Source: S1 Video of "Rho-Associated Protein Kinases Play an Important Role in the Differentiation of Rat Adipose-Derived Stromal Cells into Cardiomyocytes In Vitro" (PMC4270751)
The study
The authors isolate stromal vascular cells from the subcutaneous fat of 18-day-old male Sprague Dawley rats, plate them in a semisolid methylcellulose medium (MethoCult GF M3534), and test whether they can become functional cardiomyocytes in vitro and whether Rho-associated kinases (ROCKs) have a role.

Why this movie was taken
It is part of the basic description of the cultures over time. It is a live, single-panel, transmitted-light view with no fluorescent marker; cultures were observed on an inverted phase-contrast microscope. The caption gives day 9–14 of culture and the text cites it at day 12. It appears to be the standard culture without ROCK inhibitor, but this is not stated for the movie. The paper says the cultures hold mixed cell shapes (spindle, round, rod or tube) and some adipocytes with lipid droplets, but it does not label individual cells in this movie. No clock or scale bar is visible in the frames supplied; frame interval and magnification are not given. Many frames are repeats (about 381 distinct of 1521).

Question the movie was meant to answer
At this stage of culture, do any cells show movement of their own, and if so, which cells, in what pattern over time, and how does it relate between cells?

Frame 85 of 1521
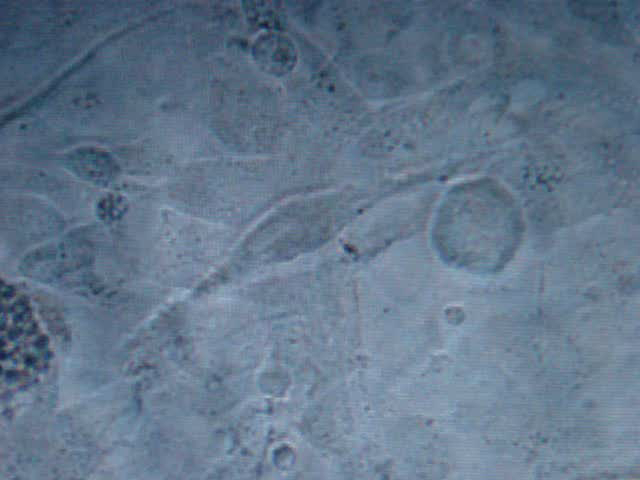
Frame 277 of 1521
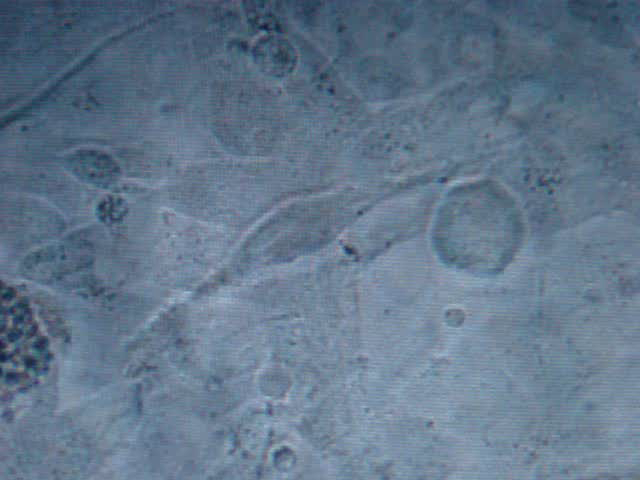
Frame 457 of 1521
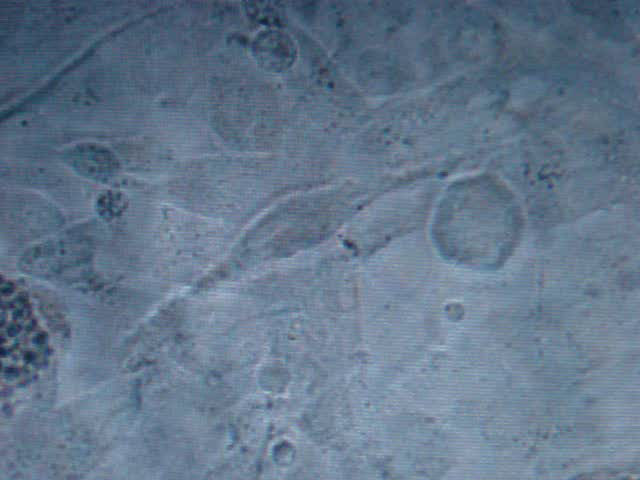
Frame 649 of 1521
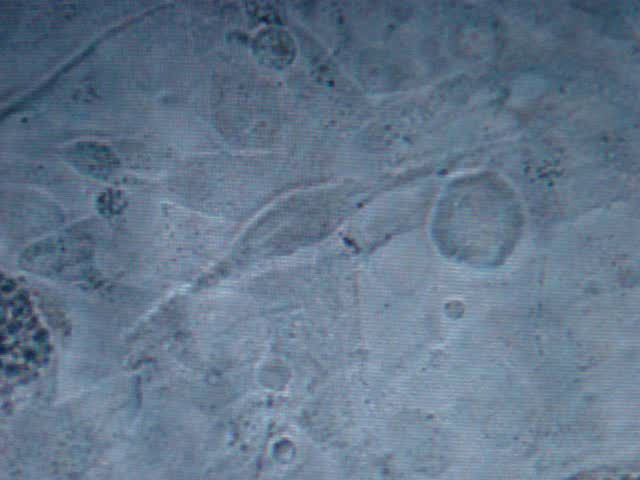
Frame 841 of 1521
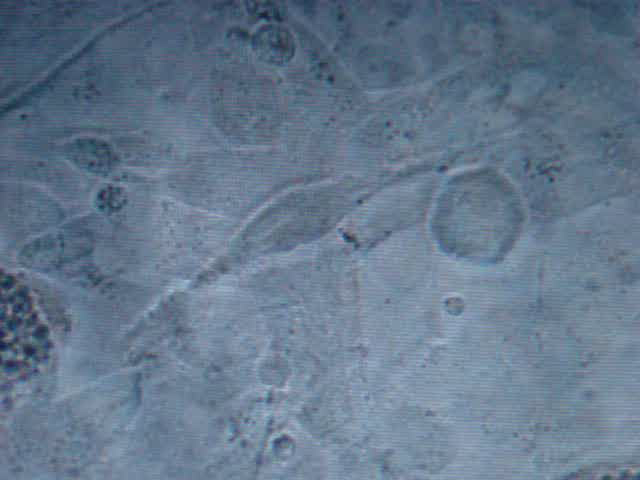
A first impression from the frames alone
Two touching cells beat spontaneously with separate, unlocked rhythms throughout. The frame-by-frame notes record about 86 axial twitches in the spindle and 93 concentric contractions in the round cell. The round cell continues through spindle pauses (for example 847-901 and 1084-1132). Coincident beats are near chance (18 against about 16 expected). Apparent contact and shared mechanical load therefore do not synchronize them. In established cardiomyocyte cultures, touching cells usually entrain through gap junctions. Absent or weak coupling, or different cell identities, would explain the lack of locking, but neither was measured. The beats themselves cannot be judged from the widely spaced contact sheets.

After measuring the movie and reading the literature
Two adjoining fat-derived cells beat independently
In one movie of a culture grown from rat fat, a spindle cell and a round cell lying against one of its arms each twitch by themselves throughout, and no link between the timing of their beats could be found.

Not testable here: whether the two cells share a junction, whether they are the same cell type, and at what depth they meet. One test went against my first reading: the round cell's small shift during spindle beats is no larger than some background shifts, so the spindle is not shown to load it.

What is seen is one pair of cells in one movie. After drift correction, fast movement lies mainly on these two cells. The round cell contracts inward at 12 of 12 sampled angles; the spindle shortens with both arms moving towards its body. Neither pattern is passive dragging. I count 93-94 round beats and roughly 92-109 spindle beats by threshold. The round cell is fairly regular; the spindle is bursty, and the round cell beats through 12 of 12 long spindle gaps.

Their timing shows no detectable relation. Coincidences are 21 against 18.5 expected, cross-correlation stays within its null, and no phase or lag stands out. A few single lags at one threshold stray from expectation (20 against 14.2 at lag -2, p=0.053; too few at -1 and +3), none beyond what 36 tests would give. Simulated one-way triggering of 30% of beats would almost always be detected, 20% usually, 10% seldom. Weak coupling remains possible.

At the apparent contact, a granule moves about 1.2 px with spindle beats and 0.24-0.34 px towards the round cell with round beats, while a granule farther along the arm does not follow the round cell. This suggests attachment, but the nearby rim may contribute.

The likeliest cause, untested, is immaturity: each cell paces itself before junctions work. Simple overlap without a junction is a close rival. Connexin45 was measured only in bulk at day 3 and day 16.

Independent beating is the source paper's own description of this movie: cells contract "rhythmically and separately", and synchronously at day 18-24. A later rat study reports the same order and the same cause. Heart cells in new contact can need about 90 minutes to lock, and mechanical pacing has a threshold, so contact without locking is not surprising. S2 also contains separately beating cells, and two of its regions beat together, showing the method detects synchrony. S3 could not be judged.

What remains new is numbers for one pair: sound, but of low novelty.

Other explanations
These overlap, so the probabilities need not sum to one.
1. Overlap without a working junction: the arm passes along or over the round cell. For: it continues past the round cell and slides about 1.2 px while the round cell does not move beyond background. Against: the granule seems to follow round beats locally. About 45%; it would also explain the missing coupling.
2. Different identities (skeletal-type beside cardiac-type). For: irregular spindle; mouse fat cultures hold both types. Against: source staining MyoD-negative in other cells; contracting thick tube cells described as cardiac-like. About 15%.
3. Weak or intermittent coupling below detection: power only 0.22 at 10% triggering. About 15-20%.
4. One cell passively dragged by the other: rejected by geometry and independent timing.
5. Drift, stripes or repeats making false beats: rejected for the main result, but small spindle beats and sub-pixel shifts below about 0.2 px are affected.

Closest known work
Nearest: PMC5290532 (opened), rat adipose vascular-fraction cells on gelatin: independent beating begins with individual cells, concurrent beating follows fusion, calcium waves independent because tight connections had not formed. Same phenomenon and proposed cause. Left as new: numbers for one adjoining pair.
PMC4270751 (source, opened): same movie, separate contraction stated; no contact or timing statistics.
PMC7810870 (opened): mouse, day 28 clusters synchronised, Cx43 between beating cells; the later coupled state.
PMC4206990 (opened): mouse; large round and thick tube cells beat, partly in synchrony; mixed cardiac/skeletal markers.
PMC517946 (opened): two rat heart cells in new contact synchronise after about 90 min; different cell source.
PMC5797104 (opened): theory; below a threshold, mechanical driving does not entrain, and pacing takes about 15 min.

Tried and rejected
Hidden coupling by phase, lag, waiting time, slow rate and coincidence: null overall. Spindle load on the round cell: claimed from a check, withdrawn after the background check. Intervals that contain more of the other cell's beats are longer, but this is expected by definition. Exact-repeat removal failed. S3 as synchrony control discarded. Two runs failed technically: registration argument and a sign error caught by its known-shift check, corrected in a check.

